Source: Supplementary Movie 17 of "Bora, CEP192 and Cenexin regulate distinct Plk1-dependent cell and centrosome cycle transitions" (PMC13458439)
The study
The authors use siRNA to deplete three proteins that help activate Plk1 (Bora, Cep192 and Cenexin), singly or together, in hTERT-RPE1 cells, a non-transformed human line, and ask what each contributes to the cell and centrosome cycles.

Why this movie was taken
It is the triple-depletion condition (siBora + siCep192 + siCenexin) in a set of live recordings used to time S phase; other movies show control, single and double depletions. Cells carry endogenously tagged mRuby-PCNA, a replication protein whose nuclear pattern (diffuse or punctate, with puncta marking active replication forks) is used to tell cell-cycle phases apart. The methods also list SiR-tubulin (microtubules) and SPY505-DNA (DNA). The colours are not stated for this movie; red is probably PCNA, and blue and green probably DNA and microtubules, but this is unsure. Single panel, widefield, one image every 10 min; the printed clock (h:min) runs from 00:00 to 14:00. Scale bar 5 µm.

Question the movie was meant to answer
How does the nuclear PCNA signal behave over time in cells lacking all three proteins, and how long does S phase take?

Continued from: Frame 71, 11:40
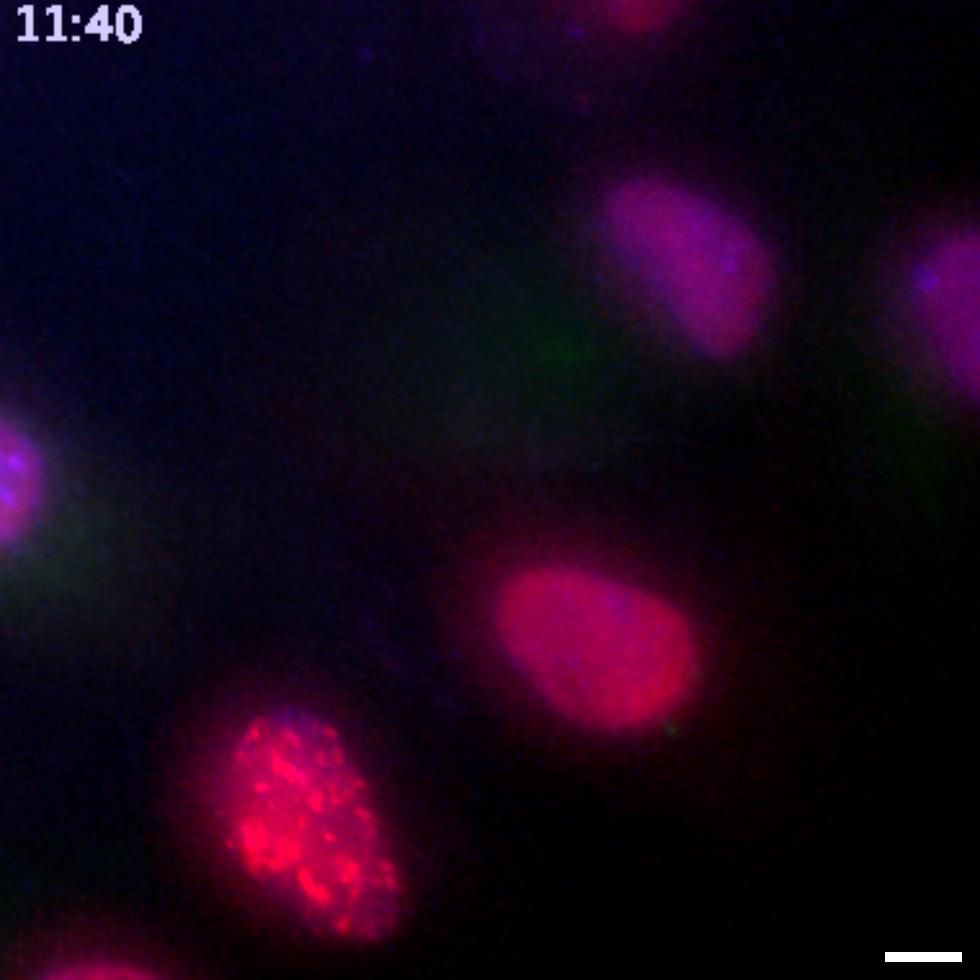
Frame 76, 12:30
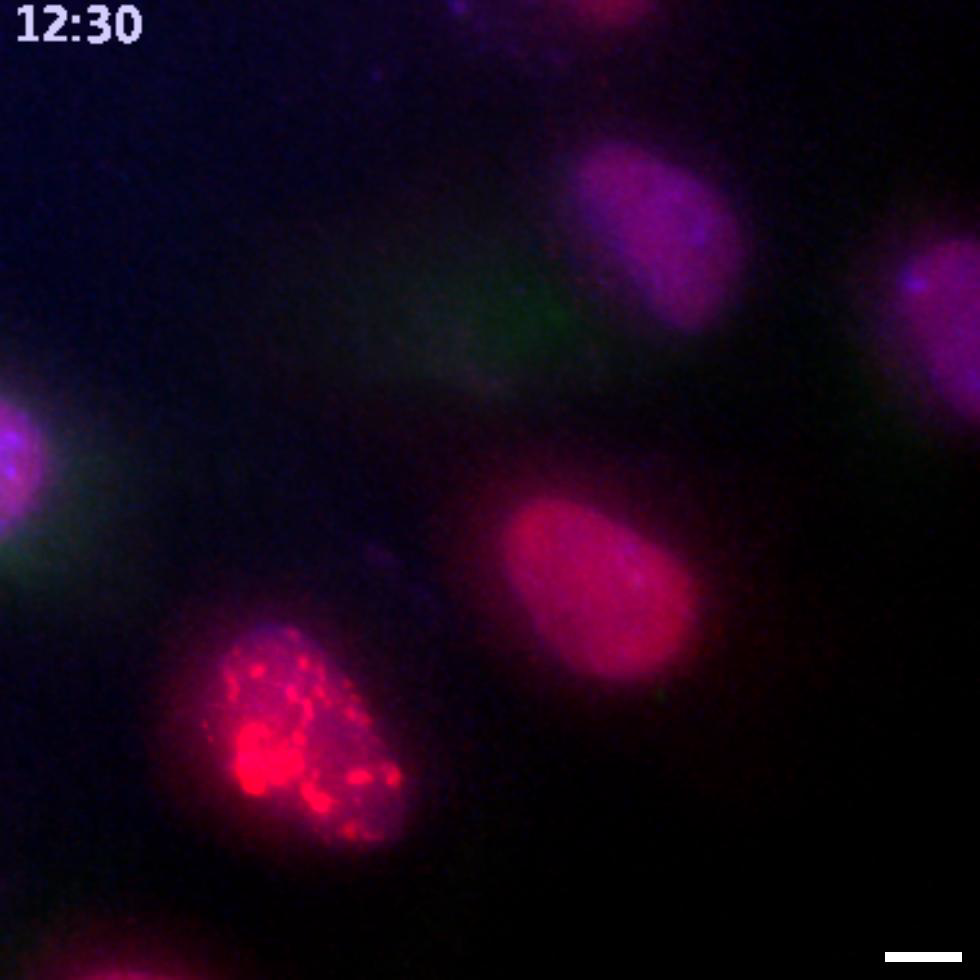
The brightest nucleus now enters what looks like very late S phase, with replication concentrating in a few large domains. By 12:10 the coarse PCNA clusters near one edge have gathered into a dominant patch about 4–5 µm across, which persists to 12:30. Meanwhile the number of separate foci falls by roughly a fifth, and DNA signal shows through at both poles. PCNA is probably being unloaded from copied chromatin while forks stay crowded in the last heterochromatin, perhaps around a nucleolus. The gradual trend argues against focus alone. The few-large-patch pattern appears only now, so my "late S" from 08:30 was probably early. In other RPE1 cells with tagged PCNA, foci likewise become larger and brighter until S phase ends (PMC5464964). PCNA has been resolvably punctate for about 640 minutes, which strengthens the case for prolongation in this cell, without showing its cause. Replication is not finished.

The PCNA-rich neighbour stays smooth and intact, still consistent with G2 but also G1. Nuclei shift about 3–6 µm in broadly the same direction, so drift may contribute alongside crawling. No visible nucleus enters mitosis.

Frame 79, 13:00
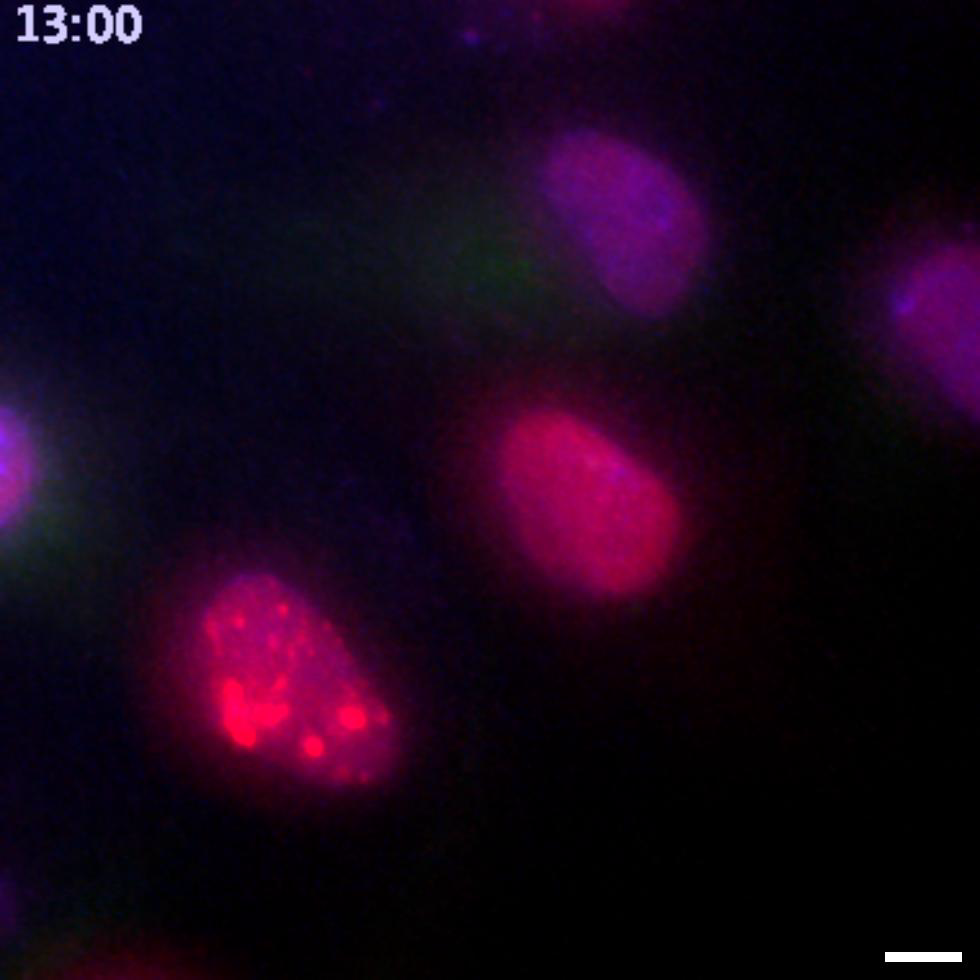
The replicating nucleus is approaching the end of S phase, as even the late-replicating domains start to finish. Its dominant PCNA patch, broad at 12:30, shrinks stepwise to a narrower, bent band along one edge by 13:00. More small specks fade, and two foci near the opposite pole become rounder and more isolated, each about 1.5 µm across. The nucleoplasm between foci looks smoother but is no brighter than at 12:30, so clamps released from copied DNA do not yet show as a richer free pool. Slight softening of focus could add to the smoothness, but the large foci stay crisp while the patch contracts. PCNA has been resolvably punctate for about 670 minutes, lengthening this cell's apparent S phase without showing its cause; the endpoint is still unseen.

The PCNA-rich neighbour stays smooth and intact, so G2 remains favoured over G1, without signs of mitotic entry. It travels nearly 6 µm, the replicating nucleus about 4 µm and the low-PCNA nucleus 2–3 µm, so crawling contributes beyond any drift.

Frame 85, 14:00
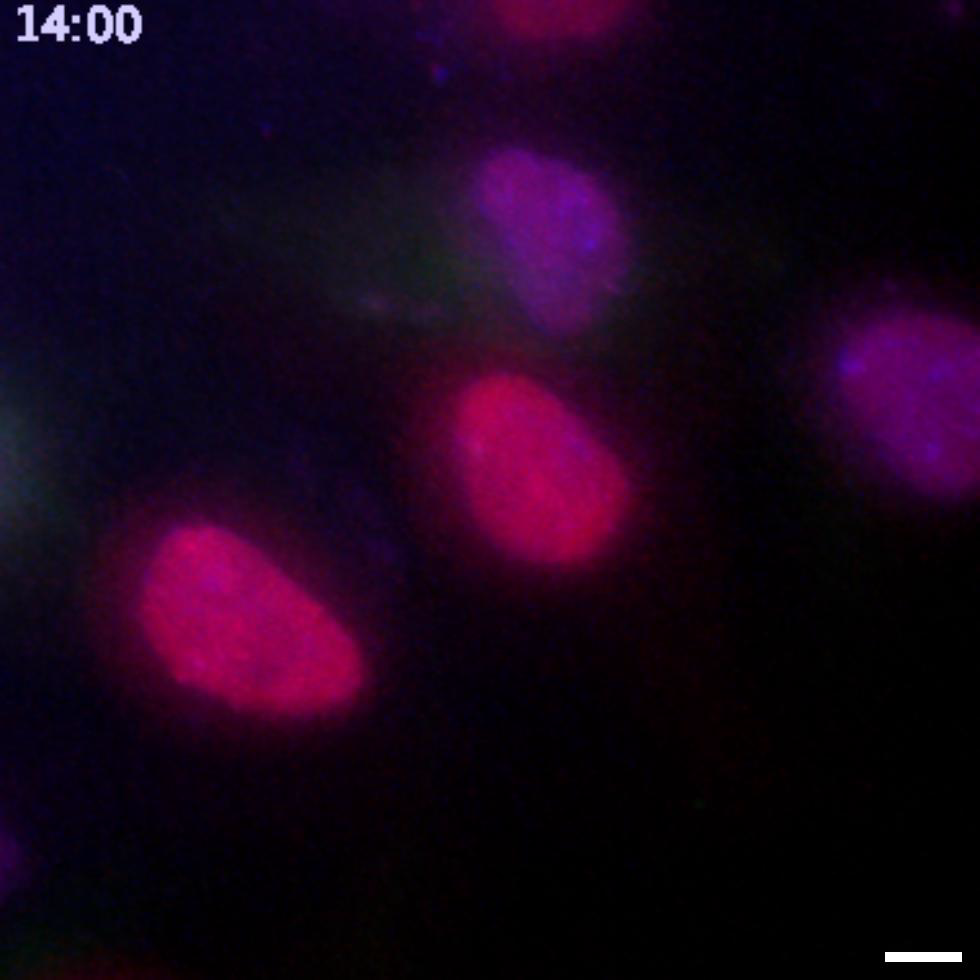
The replicating nucleus finishes S phase and enters G2. Its small PCNA specks and isolated round foci fade first, the edge band breaks up by 13:20, only faint specks remain at 13:30, and by 13:40 PCNA is diffuse, staying so to 14:00. As the last heterochromatin is copied, clamps are probably unloaded into the free pool, which matches the brighter, even nucleoplasm. The nuclear outline stays sharp and the background steady, so defocus or another flare is unlikely.

Resolvable puncta lasted about 700 minutes, or 13.5 hours counting the initial mottling. With onset unseen, S phase lasted at least 11.5 hours in this cell: replication completes without obvious arrest but appears prolonged, with the cause unproven.

This nucleus now resembles its PCNA-rich neighbour, strengthening G2 for that cell. If so, the neighbour has spent over five hours in G2, perhaps because low Plk1 activity delays mitotic entry; G1 remains possible. No visible nucleus enters mitosis.

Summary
PCNA encircles DNA at working forks, so its nuclear pattern reports replication. The cells are unsynchronised, with siRNAs against three Plk1 activators. One crawling, PCNA-rich nucleus is followed throughout. It is mottled at 00:00, more coarsely than the same nucleus after replication, so it was probably already in early S. It is grainy by 01:50, and from 03:20 foci line the nuclear edge, consistent with mid S. Foci coarsen gradually, and by 12:10 a dominant patch marks what are probably the last heterochromatin domains. The patch contracts from 12:30 and breaks up by 13:20. PCNA is diffuse by 13:40, so clamps have probably been unloaded and the cell has entered G2. A smooth, PCNA-rich neighbour stays in interphase for about five hours, probably in G2. Followed low-PCNA nuclei never show clear foci and are probably in G1 or quiescent. One cell at the field edge condenses its chromosomes by 05:40, reaches late anaphase or telophase by 06:20, and by 06:50 PCNA appears to be back in both daughter nuclei. The PCNA-channel flares at 06:40 and 07:20 are imaging faults.

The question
The movie answers this partly. PCNA goes from fine texture to many small foci, to a few large patches, to a diffuse state, so replication can progress and finish under triple-depletion conditions. Duration is only bounded: puncta last from about 01:50 to 13:30, at least 11.5 hours, or 13.5 if the mottling at 00:00 was replication. Onset was never seen. This exceeds the roughly 6–9 hours I expect for RPE1. The study's siControl clip starts with foci already distinct and reaches diffuse PCNA about 4 h 20 min later. From first rim foci to diffuse PCNA, a cell in the siBora + siCenexin clip takes about 5 h 20 min and this cell about 10 h. That supports a slow S phase here. The siPlk1 clip shows foci over a similarly long 12–13 hours, which fits low Plk1 activity as the cause. However, each clip gives one or two chosen cells, and none proves depletion, so cause and each protein's share remain unproven.

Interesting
1. The delay is not confined to late replication. In HeLa cells late S is normally the longest part, about 244 minutes of 7.2 hours (PMC3447815). Here coarse foci dominate for a similar time, 09:00 to 13:20, whereas the finer patterns before them take nine hours. Forks or origin firing may be slow from early on. Moderately sure of the pattern, unsure of stage boundaries and cause; DNA dye and light could contribute. Test with DNA-fibre assays, γH2AX staining, and matched controls without dye.

2. The smooth, PCNA-rich neighbour stays in interphase from about 09:00 to 14:00 without mitosis. mRuby-PCNA rises at S-phase entry in RPE1 (PMC5464964), so high, diffuse signal favours G2, though G1 is possible. In the siControl G2 clip, mitosis comes about 4 hours after the last foci, so this cell is modestly late; low Plk1 activity could hold it. Moderate confidence. Test with a cyclin B1 reporter, a Plk1 activity sensor, and longer imaging. The division at 05:30–06:50 shows any block is not universal; measuring residual protein in individual cells would show whether incomplete depletion explains that.

3. Low-PCNA nuclei remain without foci while followed, and one fades over the first four hours. Loss of mRuby-PCNA is an early marker of cell-cycle exit in RPE1 (PMC5464964), so these cells may be leaving the cycle, perhaps through p53 and p21 after earlier mitotic or centrosome errors. That cause is a guess. Test with p21 and Ki-67 staining, EdU labelling, and p53 loss.

